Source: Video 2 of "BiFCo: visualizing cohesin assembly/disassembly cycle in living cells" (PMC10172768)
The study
Cohesin is a ring-shaped chromosome complex that includes Psm1, Psm3 and Rad21. The authors built a split-YFP system (BiFCo) in Schizosaccharomyces pombe: one half of Venus YFP is fused to the C-terminus of Psm1, the other to that of Rad21. Neither half is designed to fluoresce alone; YFP is restored when the two proteins come together.

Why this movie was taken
To view conventional whole-YFP fusions beside BiFCo in one time-lapse, in cells getting into mitosis. Three labelled panels, each a different strain: Psm1-YFP (top left), Rad21-YFP (top right), BiFCo (bottom). Whole fusions report the total tagged protein; BiFCo reports associated Psm1 and Rad21. Strains sat in separate lectin drops on one coverslip, with identical illumination and capture; brightness and contrast were kept unchanged. YFP is shown in greyscale, with no separate DNA marker. Spinning-disk confocal; maximal projections of 15 slices, 0.28 µm apart; one time point every 3 min. No clock or scale bar is apparent in the frames supplied.

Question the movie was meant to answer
How do the level, location and time course of the YFP signal compare among the three strains?

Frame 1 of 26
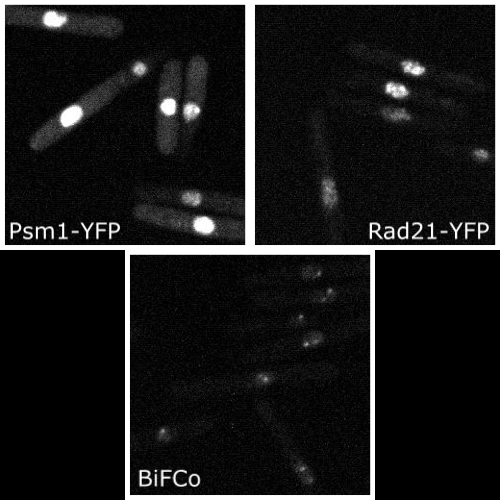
Cohesin holds sister chromatids together and shapes chromosomes by closing a ring, in which the Rad21 kleisin bridges the Psm1 and Psm3 ATPase heads. Rad21's C-terminal domain is known to bind the Psm1 head [PMC9042573], so the split Venus halves should meet when these subunits pair. In other work, fission yeast loads cohesin before replication, concentrates it around centromeres, and loses about half of its chromosomal cohesin at anaphase as separase cleaves Rad21 [PMC2718518]. The movie asks whether paired subunits follow the same course as total Psm1 and Rad21.

Most elongated cells carry one undivided nuclear signal, so they are in G2 or early mitosis; without a DNA or spindle marker these cannot be told apart. One Psm1-YFP cell already holds two separated nuclei and has therefore divided its nucleus. Psm1-YFP fills the nucleus, with a weaker cytoplasmic pool; its level varies between cells, and clipping hides internal structure in the brightest nuclei. Rad21-YFP is almost entirely nuclear and patchy, as expected of a largely chromatin-bound protein.

BiFCo is much dimmer, a faint nuclear haze with one or two foci, probably cohesin-rich regions such as clustered centromeres. Paired subunits may be a minority of the total, but incomplete Venus complementation or slow maturation could also lower the signal, so brightness alone does not measure the fraction assembled.

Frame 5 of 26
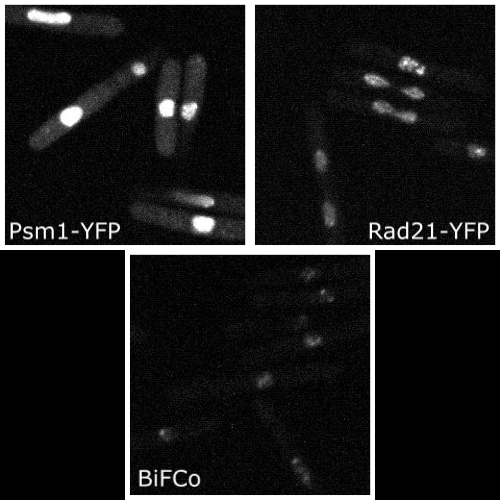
Several cells have entered anaphase B, in which the mitotic spindle lengthens inside an intact nuclear envelope and stretches the nucleus (closed mitosis). In the Rad21-YFP strain, three nuclei elongate and pinch into dumbbells one after another. Two resolve into separate daughters within these 12 minutes, while the third keeps a bridge. These cells were therefore probably already in mitosis at the start.

Rad21 passes to both daughters, so a large part of it survives anaphase onset. The initially brightest of the three loses its sharpest, partly clipped patches and becomes smoother, yet its signal summed over the whole nucleus and then both daughters changes by only about a tenth. An undivided neighbour stays bright and patchy, so bleaching is an unlikely cause. Rad21 is thus mostly spreading out and being shared between two nuclei at this stage, with little net loss yet.

Psm1 stays nuclear in two elongating nuclei. No BiFCo nucleus visibly divides. Foci blur or fade in some, perhaps as paired cohesin redistributes, but the signal is low, so its anaphase behaviour remains untested.

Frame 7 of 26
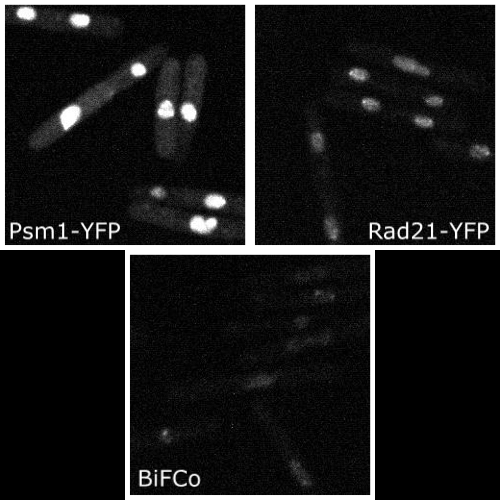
Anaphase onset now follows a clear order in the Rad21-YFP strain: cohesin's pattern changes before the nucleus divides. The undivided nucleus that had stayed bright loses its sharpest patches within about 3 minutes, then stretches; in 6 minutes its peak drops by nearly half but its summed signal by only about a fifth. This cannot come from sharing Rad21 between daughters. Separase cleavage probably contributes, and so may redistribution: in other work, centromeric cohesin spreads onto the chromosome arms from metaphase into anaphase [PMC2718518]. The remaining bridge resolves, and spindle elongation probably drives the daughter nuclei farther apart, each retaining Rad21.

BiFCo now offers the anaphase test missing earlier. One of its brighter nuclei fades and becomes a faint elongated bar, losing about a quarter of its summed signal; the nucleus below it stretches while keeping its total, and the uppermost nucleus loses its foci and spreads. Paired cohesin therefore disperses similarly. Cleavage need not separate the Venus halves at once, because Rad21's C-terminal fragment could stay on Psm1 until it is degraded.

Psm1, which separase does not cut, remains strongly nuclear as two nuclei separate and another becomes two-lobed, although clipping conceals modest losses.

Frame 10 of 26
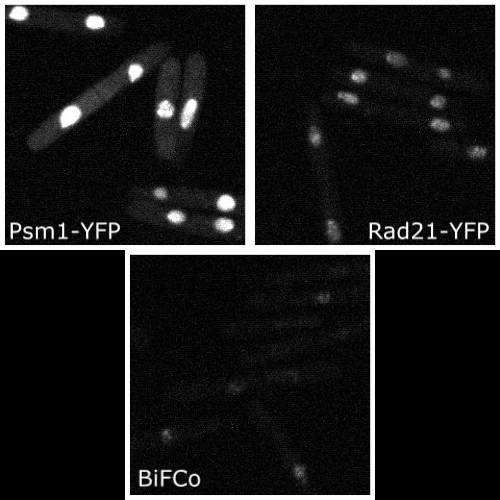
Spindle elongation is now splitting nuclei in all three strains, so the same anaphase step can be compared. The two-lobed Psm1-YFP nucleus becomes a long bar and then two well-separated daughters within about 9 minutes; a vertical cell's nucleus starts stretching in the last 3 minutes. Psm1 remains bright throughout but drops enough to escape clipping as the nucleus stretches, probably because its contents spread over a longer volume. In the cell that was binucleate from the start, the larger nucleus draws out a short tapered tip, probably under microtubule force on its envelope.

The stretched Rad21-YFP nucleus also divides, and both daughters keep signal, though one is smaller and fainter, possibly from uneven inheritance or geometry. The pair together holds about two thirds of what the bar held.

In BiFCo, both stretched nuclei and the uppermost, dispersed one resolve into paired, very faint daughters, confirming that they were in anaphase. Another nucleus fades and then becomes a dim streak, while undivided nuclei keep foci. In the two best-resolved cells, the signal summed over both daughters halves or falls further in these 9 minutes, whereas two undivided nuclei lose at most about 15%. Neither bleaching nor sharing between daughters explains that, so paired cohesin is probably lost or taken apart as the nucleus divides. Clear recovery in daughters is not yet visible.

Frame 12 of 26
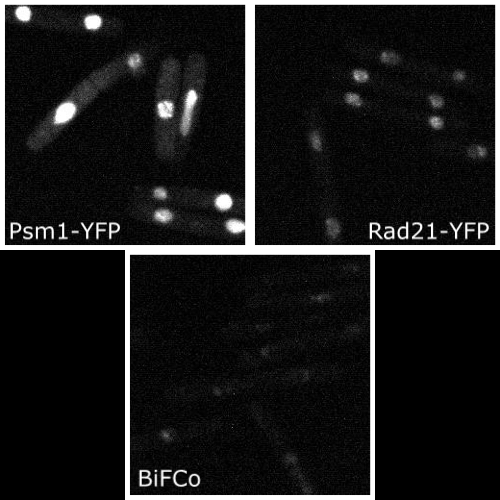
Anaphase B and its aftermath now run side by side. In BiFCo, a bright undivided nucleus dims and broadens within 3 minutes, and 3 minutes later its signal lies in two faint, separated daughters; another focus-bearing nucleus dims and stretches. This repeats the fading of paired cohesin near nuclear division, probably through cleavage and dispersal plus dilution. Compact spots in some older daughters might mark returning cohesin, but they are near noise.

Recently divided nuclei move farther apart in all three strains, as expected while spindles elongate. In contrast, older Rad21-YFP pairs drift slightly back toward the cell middle, probably after spindle disassembly, without clear Rad21 recovery. Every Rad21 nucleus dims together in the last 3 minutes, divided or not, which points to a slip in focus rather than proteolysis.

The vertical Psm1-YFP nucleus becomes a long bar, brighter at one end. The diagonal cell now bends at a thin dark line between its two nuclei, probably the division septum, so the two daughters are starting to flex at their shared wall. One daughter nucleus dims abruptly then, while its sister stays bright, so tilting out of the imaged depth is likelier than sudden Psm1 loss.

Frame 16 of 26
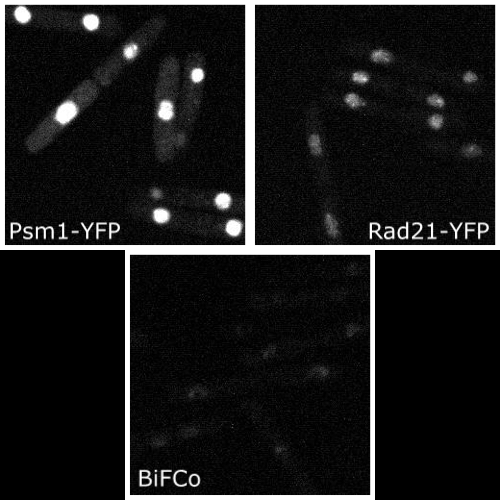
Paired cohesin is repeating its anaphase loss in some BiFCo cells while starting to return in others. A focus-bearing nucleus blurs within about 3 minutes, stretches, then becomes two faint daughters; another stretched nucleus also resolves. Meanwhile, one pair that divided earlier, still moving apart, gains broader nuclear signal, nearly doubling its sum in 12 minutes. This could reflect Psm1-Rad21 reassociation, perhaps with new Rad21, although Venus maturation may delay the readout.

The Rad21-YFP pair that divided last brightens in both daughters, by about a third in the last 9 minutes, and looks patchier, consistent with Rad21 re-accumulating and reloading onto chromatin after division. Older pairs rebound from the brief dimming but then stay level, so this recovery is not shared by all daughters, and a depth change in one cell could add to it.

The Psm1-YFP bar divides within 3 minutes. One daughter later nearly vanishes while its sister stays bright, and neighbouring nuclei change in opposite directions, so depth shifts are likelier than Psm1 turnover. The previously bent cell straightens and its dim nucleus brightens again, supporting tilting. Its thin septum line has widened into a dark gap between rounded ends, so the daughters are probably separating by septum cleavage.

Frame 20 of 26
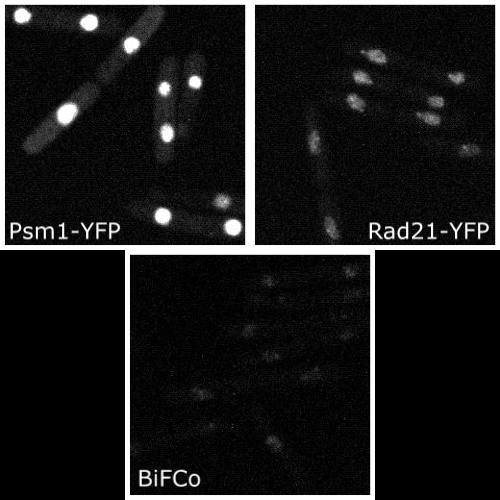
Cells at different stages now show paired cohesin leaving and coming back. In BiFCo, the youngest daughter pair more than doubles its spacing in 12 minutes as the spindle elongates, with both nuclei still faint. Two pairs that divided earlier brighten for 9 minutes, by roughly a quarter and a half in summed signal, and one of them drifts together, probably through Psm1-Rad21 reassociation after the spindle has gone. In the last 3 minutes those nuclei dim while nuclei in the neighbouring cells appear suddenly; this opposite, simultaneous jump is probably a focal tilt, so only the earlier, progressive gain counts as recovery.

The youngest Rad21-YFP pair goes on brightening and now holds nearly its pre-division total, while older pairs stay level. Daughters remain patchy, and several taper to a point. Interphase microtubules probably pull or push on the nuclear envelope there, consistent with spindles having disassembled.

In Psm1-YFP, a compact nucleus becomes a bar and then two daughters within about 9 minutes. Its signal drops at full stretch, then brightens again as the daughters round up, favouring dilution over Psm1 loss. The nearly lost daughter beside it reappears and disappears within minutes, and both nuclei of another cell dim together, too fast for protein turnover and consistent with depth shifts.

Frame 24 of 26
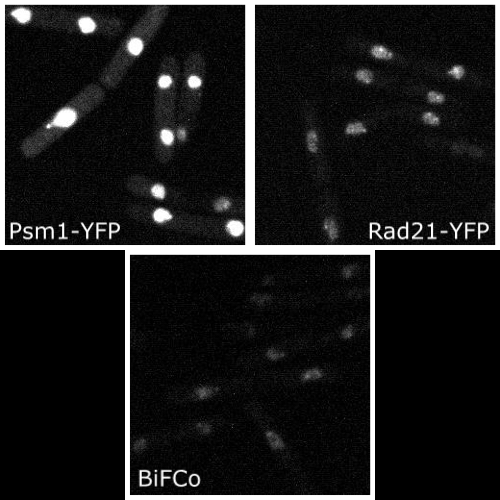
Paired cohesin is returning strongly after mitosis. In BiFCo, several daughter nuclei brighten progressively over 12 minutes. In the brightest pair each daughter now about matches the undivided nucleus it came from, so the two together hold roughly twice the pre-division signal: new pairs must have formed, beyond reuse of old ones. Other nuclei fade, so illumination cannot explain the gain, though depth shifts might contribute. Psm1 and Rad21 probably reassociate as new Rad21 accumulates and loads; slow Venus maturation could make this appear later than it happens.

Rad21-YFP daughters remain patchy, and some gain sharper spots, consistent with chromatin reloading. One daughter swings abruptly in the last 3 minutes while its probable sister barely moves, suggesting septum cleavage. The one nucleus still undivided, dimming for some time, spreads and becomes faintly two-lobed, probably entering anaphase late; depth change may account for much of its dimness.

The youngest Psm1-YFP pair separates further for 6 minutes, then recoils slightly, probably marking spindle disassembly. The large nucleus that had drawn out a tip before septation does so again toward the same cell end, now with a bright spot at the point, probably from microtubule force on its envelope. A missing daughter reappears with its cytoplasm, confirming that Psm1 had not been lost.

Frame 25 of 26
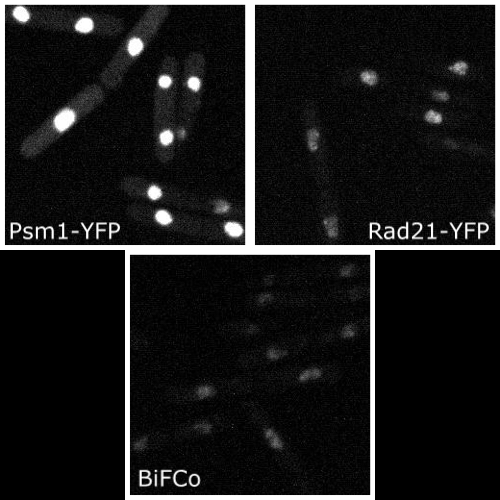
The last undivided Rad21-YFP nucleus has now divided: its faint two-lobed shape of 3 minutes earlier resolves into two separate, dim patches with only cytoplasm-level signal between them, as in the other anaphase cells. Its faintness probably reflects both Rad21 dispersal and a poor focal position.

Newly separated daughter cells are probably coming apart in the same strain. Two daughter nuclei that were patchy and clearly labelled disappear within 3 minutes, without first stretching or spreading, while their probable sisters stay visible. The weak cytoplasmic haze around them vanishes too, so whole cells have left the imaged volume; proteolysis of Rad21 would be unlikely to erase one sister so abruptly and spare the other. Septum cleavage probably freed each daughter to swing or drift away, as one had already begun to do. Cell walls are not visible here, so this remains an inference.

In Psm1-YFP, the tapered protrusion retracts and that nucleus rounds up, as does a neighbouring pointed one. This supports a transient force on a deformable envelope, probably from interphase microtubules.

BiFCo daughters keep their recovered signal, with no further gain beyond flicker.

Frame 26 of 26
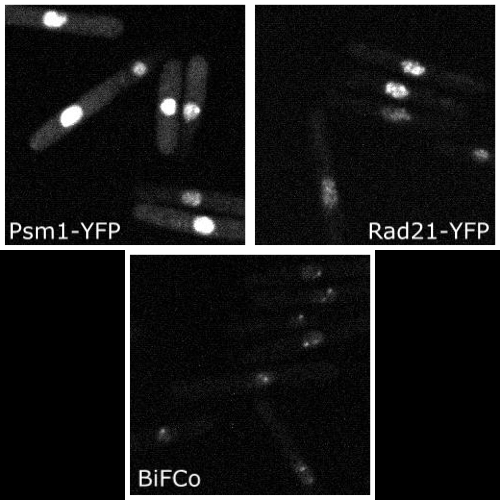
The cells have not gone back through mitosis: this frame is the opening frame shown again, because the movie loops. In all three strains at once, daughter pairs are replaced by the same single, more central nuclei, in the same places and with the same patches as at the start. It should be read as a before-and-after comparison, not as cohesin reassembling.

Before division, two Rad21-YFP nuclei are bright and sharply patchy, probably chromatin-bound cohesin; each late daughter is dimmer, largely because two nuclei now share the protein, with cleavage and incomplete replenishment adding to it in some pairs. Psm1-YFP stays strongly nuclear in both states, although one undivided nucleus escapes clipping and shows a bright spot, possibly a cohesin-rich region. Undivided BiFCo nuclei show compact foci over faint haze, whereas the late daughters show broader signal of similar total in the brightest pair. Paired cohesin had therefore recovered in amount there, to about twice the starting signal per pair, without fully regaining its focal pattern, though focus differences could blur those foci.

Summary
Cohesin forms a ring in which Rad21 bridges the Psm1–Psm3 heads and holds sister chromatids together until separase cuts Rad21; in other work about half of chromosomal cohesin is lost at anaphase [PMC2718518]. At 0 min most cells have one undivided nucleus. Psm1 fills it with a weaker cytoplasmic pool, Rad21 is patchy, and paired Psm1–Rad21 forms foci over faint haze. Within 12 min several nuclei stretch and divide, as in closed mitosis. A bright Rad21 nucleus loses its patches by 15–18 min, before dividing, and its total falls by about half by 30 min. BiFCo foci blur or fade near division in several cells (15–45 min), and in two well-resolved cells the sum over both daughters halves or falls further during the split, while Psm1 stays strongly nuclear apart from dips during stretching and apparent depth shifts. From about 36 min one Rad21 pair brightens back to nearly its pre-division total; older pairs stay level. BiFCo pairs brighten from about 36–48 min and continue to 72 min. Spindle elongation separates nuclei, later drift and recoil suggest disassembly, and septa split some daughters apart. Real time ends at 72 min; frame 26 repeats frame 1.

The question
The movie answers this partly. Level: Psm1-YFP is brightest, Rad21-YFP intermediate and BiFCo dimmest (frame 1). Location: Psm1 is nuclear plus cytoplasmic, Rad21 almost wholly nuclear and patchy, and BiFCo nuclear and focal before division. Time course: Psm1 persists; Rad21 smooths, then drops by up to about half but remains in daughters (frames 5–11); BiFCo falls close to cytoplasm level around division (frames 7–16) and returns strongly as broader signal (frames 16–25), each daughter of the brightest pair about matching the undivided nucleus. Undivided BiFCo nuclei fade far less, so bleaching does not explain the loss; in the companion APC/C movie, signal stays bright in cells that septate, which fits a regulated loss. The ranking and persistence of Psm1 are clear. Exact extents are not, because Psm1 is clipped, BiFCo is weak, focus shifts (notably frames 12 and 20), cells are few and DNA is unmarked. Brightness cannot give the assembled fraction.

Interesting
1. Paired cohesin returns in amount before its compact foci do (frames 1, 24): the brightest pair reaches about twice its pre-division total. Loading along arms may precede centromeric enrichment, or focus and Venus maturation may hide foci. Confidence is good for the gain, moderate to low for the missing foci. Imaging BiFCo with a centromere marker through the next S phase would test this.

2. Rad21 patches vanish before the nucleus stretches (frames 5–7), when most of the total is still there, so dilution between daughters cannot explain it. Centromeric cohesin is known to spread onto arms from metaphase, dependent on Aurora B [PMC2718518]; this, or release of uncleaved cohesin, might accompany separase cutting. I am fairly sure of the change in that nucleus, less of its cause. Aurora B inhibition, noncleavable Rad21, a *wpl1* deletion and FRAP with a spindle marker would separate these routes.

3. One large Psm1 nucleus, in a cell that was binucleate from the start, repeatedly draws out a tapered tip toward the same cell end (frames 7–11, 19, 23–24) and rounds up between times; the last, with a bright spot at its point, retracts within 3 min. Interphase microtubules are known to push on the envelope, and interphase centromeres cluster beneath the spindle pole body [PMC6829894], so the tip could be cohesin there. Confidence is good for the shape and its recurrence, low for the mechanism. Tubulin, Sad1 and centromere markers, plus microtubule depolymerization, would test it.

